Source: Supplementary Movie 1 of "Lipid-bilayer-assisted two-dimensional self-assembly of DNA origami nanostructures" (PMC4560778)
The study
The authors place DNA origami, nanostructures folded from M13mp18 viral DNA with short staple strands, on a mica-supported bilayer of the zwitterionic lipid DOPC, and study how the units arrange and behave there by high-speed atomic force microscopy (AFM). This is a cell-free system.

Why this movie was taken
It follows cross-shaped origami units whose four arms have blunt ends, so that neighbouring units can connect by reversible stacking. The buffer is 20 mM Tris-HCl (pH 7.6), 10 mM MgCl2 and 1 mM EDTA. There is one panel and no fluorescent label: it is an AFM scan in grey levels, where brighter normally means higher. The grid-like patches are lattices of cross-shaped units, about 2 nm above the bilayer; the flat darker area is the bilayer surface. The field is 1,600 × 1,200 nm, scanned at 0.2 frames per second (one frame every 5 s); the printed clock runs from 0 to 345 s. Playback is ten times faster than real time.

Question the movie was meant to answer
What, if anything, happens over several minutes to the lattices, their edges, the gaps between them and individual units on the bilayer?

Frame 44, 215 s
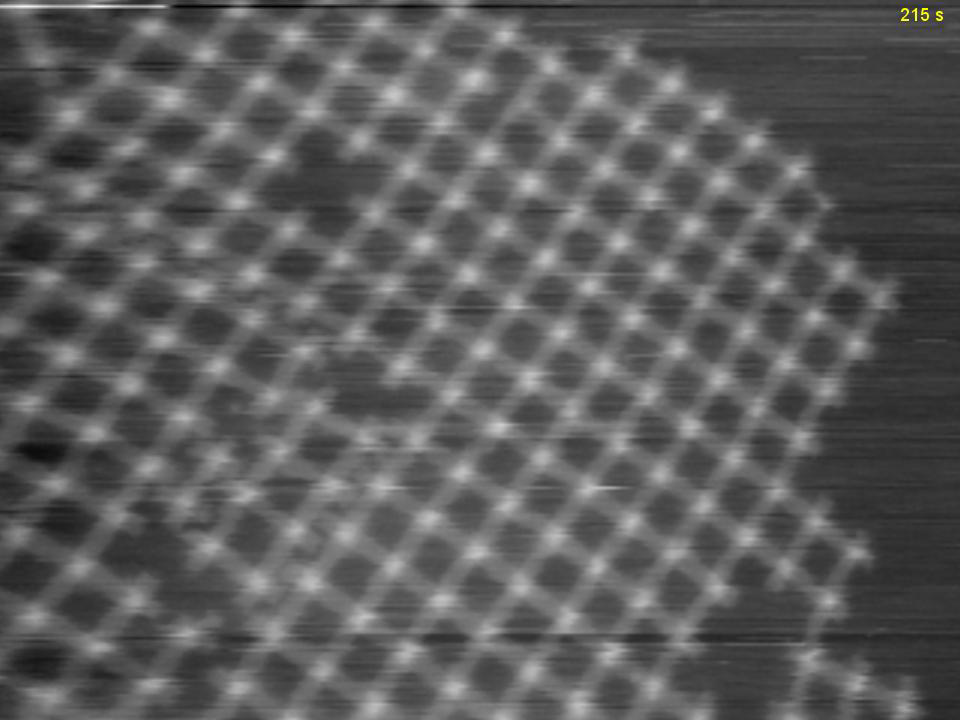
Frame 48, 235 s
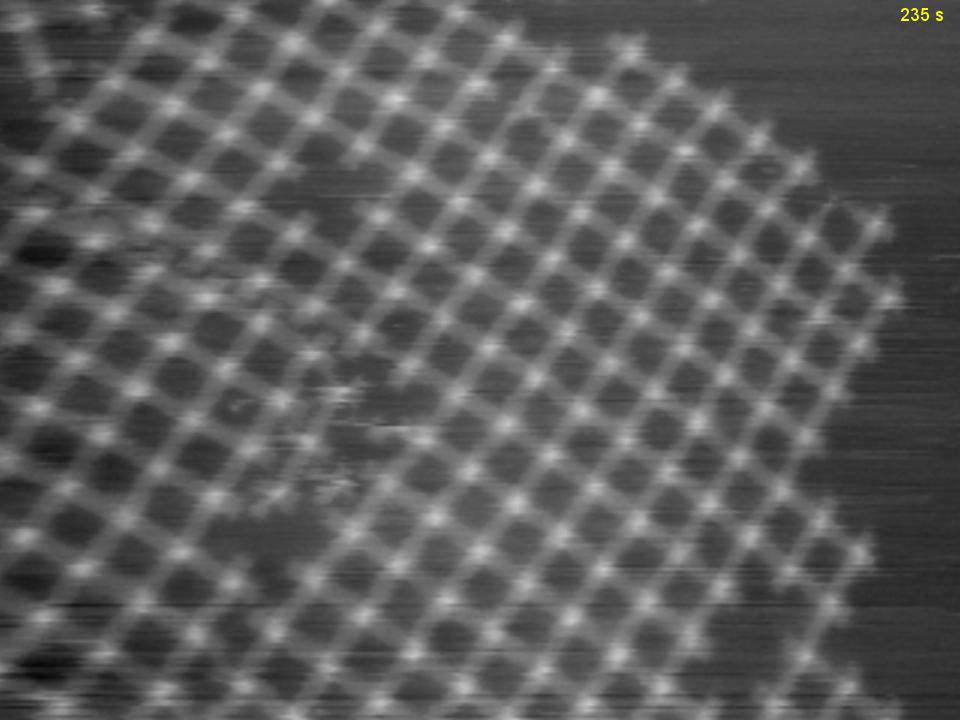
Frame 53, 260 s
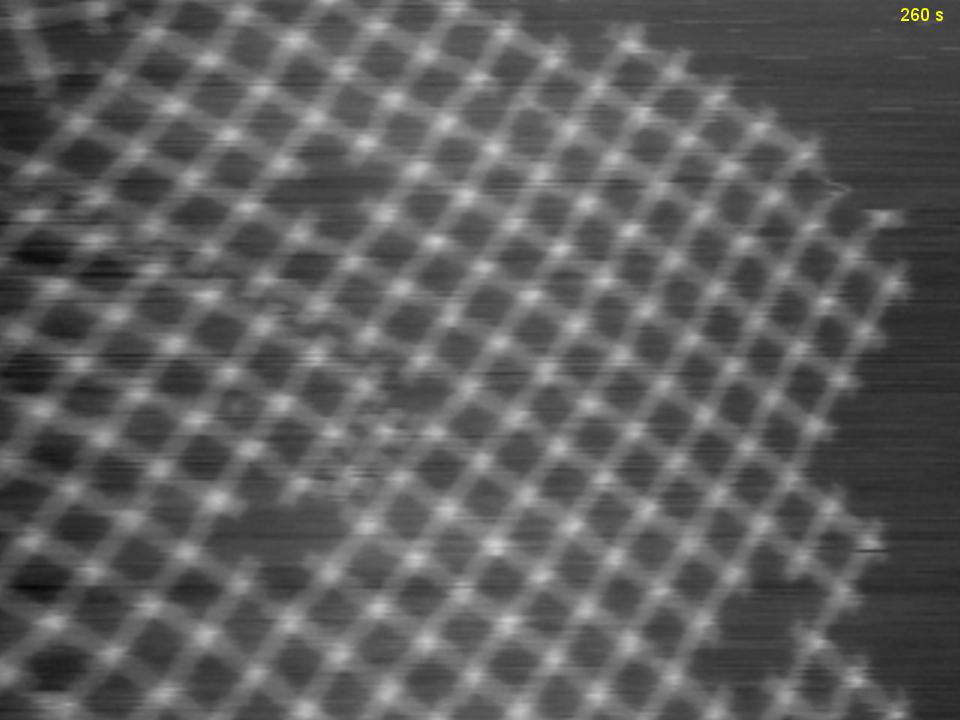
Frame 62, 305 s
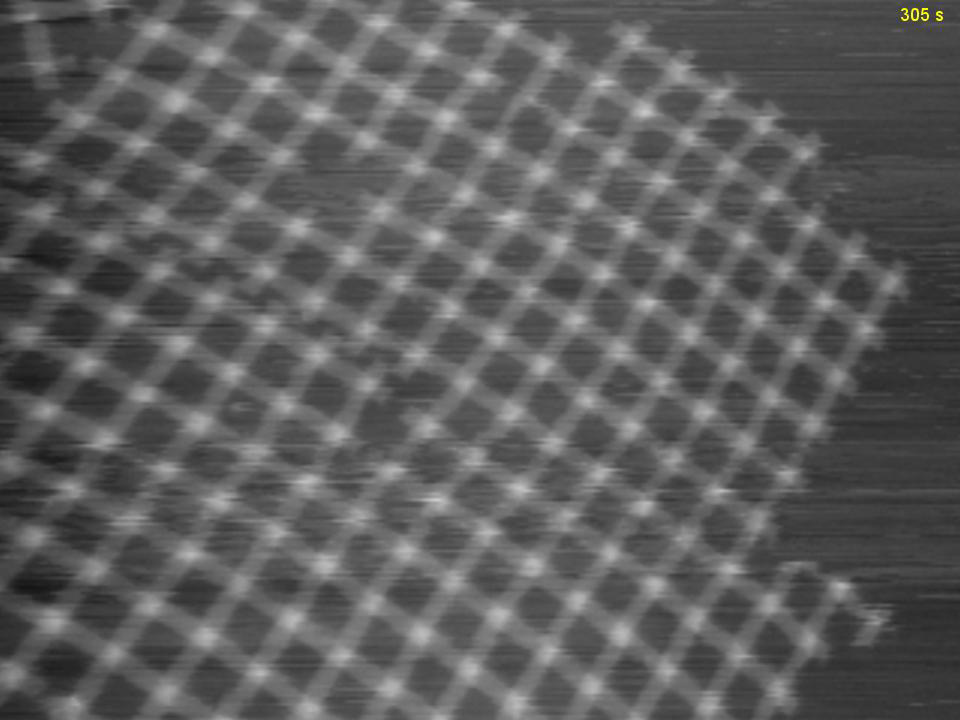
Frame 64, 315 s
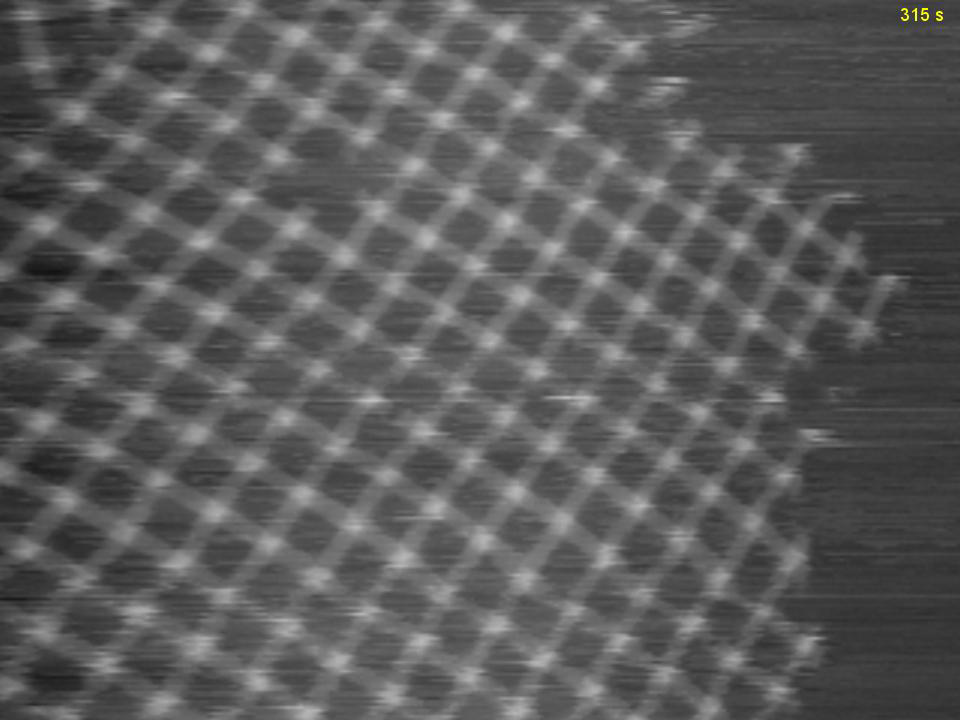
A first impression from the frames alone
A multi-site recess stays empty while a chain of units closes it off, then fills within about one scan once that chain breaks. Seen: after the cluster docks, the corner, a one-unit-wide link and the cluster surround a bare recess. It stays open through 285 to 290 s although its sites should offer several stacking contacts. At 295 s the corner breaks and the cluster leaves, and by 300 s the recess is filled in register. Exposed inner corners elsewhere filled within seconds to tens of seconds. Inference: units probably arrive by sliding on the bilayer and cannot cross a closed stacked wall or easily drop in from the buffer, so lattice topology, not only contact number, controls filling. The units of the broken wall may themselves have filled it. This is independent of the interior hole and supports the same gating idea.

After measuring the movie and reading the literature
Closed lattice notch filled as its wall collapsed
A two-unit notch at the edge of a DNA-origami lattice stayed empty for 75 seconds while a chain of units closed it off and filled within one 5-second scan after the chain broke, but this is one event, the break itself freed enough units to fill it, and a matched count of closed and open sites showed no difference.

The test that the gating idea needs came out uninformative. On the right edge of this movie, empty sites with three occupied neighbours filled in 1 of 26 site-scans when closed and 1 of 22 when open. These counts come from very few independent sites, so they neither support nor exclude an effect. Marked units, the other test, cannot be supplied from this movie.

The observation itself holds, for one event. A two-site notch in register with the lattice is closed off when a loose cluster docks and a one-unit chain links it to the corner. Counting the first tilted docking frames, the chain is present for 75 s and both sites stay at bilayer height. At 295 s the chain, cluster and two corner units are gone and the notch is still bare; at 300 s both sites are full. Closure below the field is not seen, although arm brightness leans weakly that way.

My preferred account is that the collapse supplied the units. Three corner units disappear as two sites fill, and the new arrangement resembles the old corner moved down one step. Edge change jumps at the same moment. Identity, route and cause are untested, because the units carry no marks and scans are 5 s apart. Against this account, streaks on the bilayer were already strong in one patch just before the break without any filling.

Some evidence fits slower filling of enclosed sites. An interior hole was bare in all 12 frames sampled, and a half-covered pocket site filled one to two scans after the cluster left. But that departure also came with a burst of edge change, and the notch had been open and bare earlier, in frames 36-37 and 42-43.

The strict claim, that units cannot cross a wall, has an event against it. In Supplementary Movie 2 a hole fills while its inner wall is intact, as an edge unit vanishes and a streak crosses the wall. In frame 67 of the main movie the unit in one notch site drops out partway through the scan, and its lower arms reappear some rows below with its neighbours in place. The same unit may have returned, and the tip may have moved it.

The source paper prints the notch before and after in Fig. 3b without comment, and describes exchange at this edge and a monomer jumping into a defect. The nearest reviews opened add boundary rearrangement and repair. What is left as new is the timing of one notch. I hold local rearrangement at about 60%, with weak gating still possible.

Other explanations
1. Weak gating (closure slows entry), about 25% as a real contributor. FOR: 75 s bare; an interior hole bare in all 12 sampled frames from 23 to 70; Movie 2's hole bare at least 80 s; three-contact site W2 in a pocket half-covered by the cluster, bare in frames 18-36, filled in 37, one to two scans after the cluster left. So 2 of 2 release events were followed by filling. AGAINST: both came in bursts of edge change (frames 33-35: 13-19; 59-60: 12-15); the open recess stayed bare in frames 36-37 and 42-43; matched count shows no difference.
2. Strict gating (units cannot cross a stacked wall): 1 event against in Movie 2, where a hole fills between frames 17 and 18 with the inner wall intact, an outer edge unit vanishes and a streak crosses the wall. Also, in frame 67 E2, then enclosed by neighbours in view, is cut off partway through the scan, and its lower arms reappear some rows below. A unit can thus leave an enclosed site and one can be back within the same scan; it may be the same unit, or tip-driven. A second interior hole fills in frames 54-55, but beside a disordered boundary.
3. Drop-in from buffer: about 10%; not separable here. Authors propose it for a close-packed defect.
4. Tip-triggered rearrangement: not excluded; streaks cross the corner in frame 60 and frame 67 shows mid-scan loss. No force or scan-rate control.
5. Recess open below the field: not excluded, weakly disfavoured.

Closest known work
PMC4560778 (source, opened) is nearest: same movie, edge exchange by small oligomers and defect filling. Left as new: only the unremarked timing of one recess closing, staying bare and filling; its Movie 2 example runs against strict gating.
PMC9268156 (opened, passages): review of the same system; boundary rearrangement and grid-defect repair; no closed/open comparison in the passages read.
PMC9853508 (opened, passages): review; point defects healed by free monomers on bilayers; line defects on mica need concerted rearrangement; no topological gating in the passages read.
Not opened, search result only: PMC10024684 (vacancy healing in colloidal graphene), PMC9799019 (vacancy hopping in colloidal crystals), PMC7496922 (HS-AFM tip effects on DNA origami).

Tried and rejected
- First drift fit locked to wrong lattice offsets; replaced by step tracking. Frames 15-17 not used.
- First closed/open census returned no counts through a coding fault and its lattice fit was poor (rms 4.6 px); discarded. Second census (fit rms 2.1 px) recovers E1 filling at frame 61 but has few independent sites and misses out-of-view neighbours. In it even no-contact sites register 10 fills in 389 site-scans, mostly expected from passing oligomers or mis-registered units, so single fills are weak.
- The census fill of E2 after frame 67 is a partial-scan loss and return, not an ordinary filling.
- W2 as a clean open counterexample: rejected, its pocket mouth is about a unit wide by eye and it fills after the cluster leaves.
- Streak fraction as a count of mobile units: noisy.
- Arm brightness for closure below the field: weak lean only.
- Searches for closed-versus-open filling found no direct match.

